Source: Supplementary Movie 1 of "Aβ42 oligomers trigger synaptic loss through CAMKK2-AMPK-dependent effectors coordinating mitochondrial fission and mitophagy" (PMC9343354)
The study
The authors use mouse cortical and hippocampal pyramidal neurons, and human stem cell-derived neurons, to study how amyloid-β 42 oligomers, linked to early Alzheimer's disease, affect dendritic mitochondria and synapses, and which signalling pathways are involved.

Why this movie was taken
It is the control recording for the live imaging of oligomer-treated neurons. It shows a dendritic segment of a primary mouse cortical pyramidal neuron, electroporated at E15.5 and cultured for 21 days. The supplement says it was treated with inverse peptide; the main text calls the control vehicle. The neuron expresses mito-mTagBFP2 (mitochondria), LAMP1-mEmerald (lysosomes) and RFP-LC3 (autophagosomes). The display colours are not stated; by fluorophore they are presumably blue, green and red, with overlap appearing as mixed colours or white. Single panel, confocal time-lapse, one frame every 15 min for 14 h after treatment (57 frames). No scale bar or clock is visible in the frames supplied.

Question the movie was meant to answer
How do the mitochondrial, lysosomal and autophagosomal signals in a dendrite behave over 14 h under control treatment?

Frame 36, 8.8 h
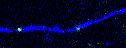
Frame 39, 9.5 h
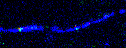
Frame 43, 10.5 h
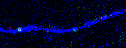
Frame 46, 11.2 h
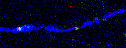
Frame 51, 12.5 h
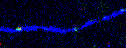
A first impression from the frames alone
A mitochondrial gap appears to travel outward as successive mitochondria shift toward the main compartment. Gaps in mito-mTagBFP2 open and close in spatial order. One opens behind the thick mitochondrion (9.2-9.5 h) and narrows as the next mitochondrion advances. A break then shows just beyond the settled LAMP1 vesicle (9.8-10.2 h, again 11.0 h), followed by a farther gap from 11.2 h that closes by about 12.8-13.0 h as its far tip moves toward the main compartment. The earlier notes treat these as separate reversible gaps. Together they could be one vacancy handed outward while a chain of mitochondria each hops the other way. That would keep coverage nearly constant without fission and would suggest coupling between neighbours, for example by thin tethers, shared cytoskeletal flow or space exclusion. The sequence is seen; the coupling is a guess. The nearest-to-end gap, also wide at 9.5 h, does not fit a simple single vacancy, and focus changes could create some breaks.

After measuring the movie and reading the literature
Mitochondrial gaps come and go, no outward relay
In one control nerve-cell branch, six sites along the mitochondria opened gaps that later closed or recurred, but three of the six had already been open earlier and a direct test found no sign that a closing gap was passed outward to the next site.

The first reader noticed gaps in the mitochondrial label of a control dendrite opening farther and farther out, and proposed that one empty space is handed along while mitochondria hop the other way.

The tests that idea needs came out against it, in the one dendrite available. A closing gap was not followed by an opening at the next site outward more often than chance (p 0.75), though injected hops were found in 100 of 100 trials. Identity tests, such as photolabelling one mitochondrion, cannot be run on this movie.

The gaps are real. Three main ones fall to about 0.15 of the median shaft signal, near x 46 at 9.25-10 h, x 79 at 9.75-11.25 h and x 100 at 11.25-12.5 h. Flanks stay bright and landmarks move one or two pixels, so focus or drift is unlikely to be the main cause. At the first gap the described choreography is there: the thick mitochondrion's rear retreats and, about half an hour later, its neighbour's near end follows. The picked order of three gaps also holds.

Counting every site changes the picture. Of five adjacent pairs, the outer site opened later in three and earlier in two, and where it opened later the inner gap was still open or recurred. Three of six sites had already been open, including the "second" gap, seen at 2.5-4.25 h and at 6 h; the earlier of these frames are dim. The innermost and outer gaps open with the first one. The second mitochondrion shortens and lengthens more than it hops, and the third ends within its earlier range. Vacant length swings between 1 and 17 pixels. Order against position is not significant in the reader's window, although that test alone is weak.

Some measurements lean the other way. Near 11.25-12 h the second mitochondrion's thin outer end dips inward and the third shifts by about 1.7 pixels. One of 15 neighbour correlations exceeds its null. Two distant gaps rise and fall together (0.59), and inward hand-off approaches significance (p 0.063). So I do not claim full independence, only no detectable outward relay.

The amyloid-treated movie shows long-lived, nearly fixed gaps but is not a control repeat.

My reading is ordinary extension and retraction of mostly stationary mitochondria (about 70%); the cause is untested. The paper's control kymograph shows what looks like the first gap, unmarked. Faits 2016 already describes stable dendritic mitochondria with rare displacements. What remains is one pairwise gap-filling event.

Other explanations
1) One vacancy handed outward by coupled hops, about 4%. For: A, C, D in order (2 of 2 picked steps); edge order at A; small inward steps at C and of the third mitochondrion near frames 46-49. Against: 3 of 5 pairs fail either order or prior-closed criteria; no pair closes before the next opens; hand-off p 0.75; vacant length varies from 1 to 17 px.
2) Local coupling of just the first pair, or an extended mitochondrion thinning, tearing and refilling, about 15%. For: edge order at A. Against: 1 event only; the neighbour's thick far end moved before its near end.
3) Shared cause acting on several sites at once (segment-wide contraction, or focus), about 10%. For: A0, A and E open together at frames 37-40; A-E correlation 0.59; brightness step near frames 18-20. Against focus for the main gaps: flanks keep peak 199-227 and similar width in frames 37-41; LAMP1 at the inner gap 84.8 v 89.7; diffuse red in gap A 2.9 v 3.8 (sd 2.4) is too noisy to decide.
4) Dendrite drift, about 1%: LAMP1 spots move about 1-2 px while the A valley moves about 12 px.

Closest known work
Nearest opened: PMC4749546 (passages), Faits 2016, mouse retinal ganglion cell dendrites: no movement at P21 in fast imaging, rare displacements over 15-30 min that the authors suggest relate to fission, fusion or mitophagy. Same: mostly stationary mature dendritic mitochondria with occasional shifts. Differs: retina, shorter imaging, no gap ordering.
PMC10766606 (opened, passages): dendritic mitochondrial compartments about 30 um long, single or stacked filaments, stable 60-120 min through cytoskeletal tethering. Same: stable multi-mitochondrion compartments. Differs: no moving-gap analysis.
PMC10923867 (opened, passages): photoactivation time-lapse of fusion and fission in dendrites of primary cortical neurons. Same: local remodelling. Differs: no gap tracking.
PMC2515853, PMC8423438, PMC10998583: search results only. Searches for coupling, spacing or repulsion returned no travelling vacancy.
Left as new: nothing established; only a single pairwise gap-filling event.

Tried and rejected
Valley tracks for A0 and D wander onto neighbouring minima outside their open phases, so slopes not used. Edge fits at shallow gaps are unstable (errors of tens of px) and were discarded. Long-interval window correlation saturates or scores low for the inner and outermost windows. Gap-depth correlations are mixed: A-C 0.19, A-D -0.38, A-E 0.59, A-B -0.32, C-D -0.22, C-E -0.43, C-B -0.19, D-E -0.37, D-B 0.55, E-B -0.59; autocorrelated, descriptive only. Negative values between some sites would fit one gap closing as another opens, but the timed outward test did not support it. Diffuse RFP-LC3 as a fill was too noisy. Injections used deep, clean gaps, so power for shallow gaps is lower. Site B is a dim boundary and opens only briefly, so pairs including it are weaker.

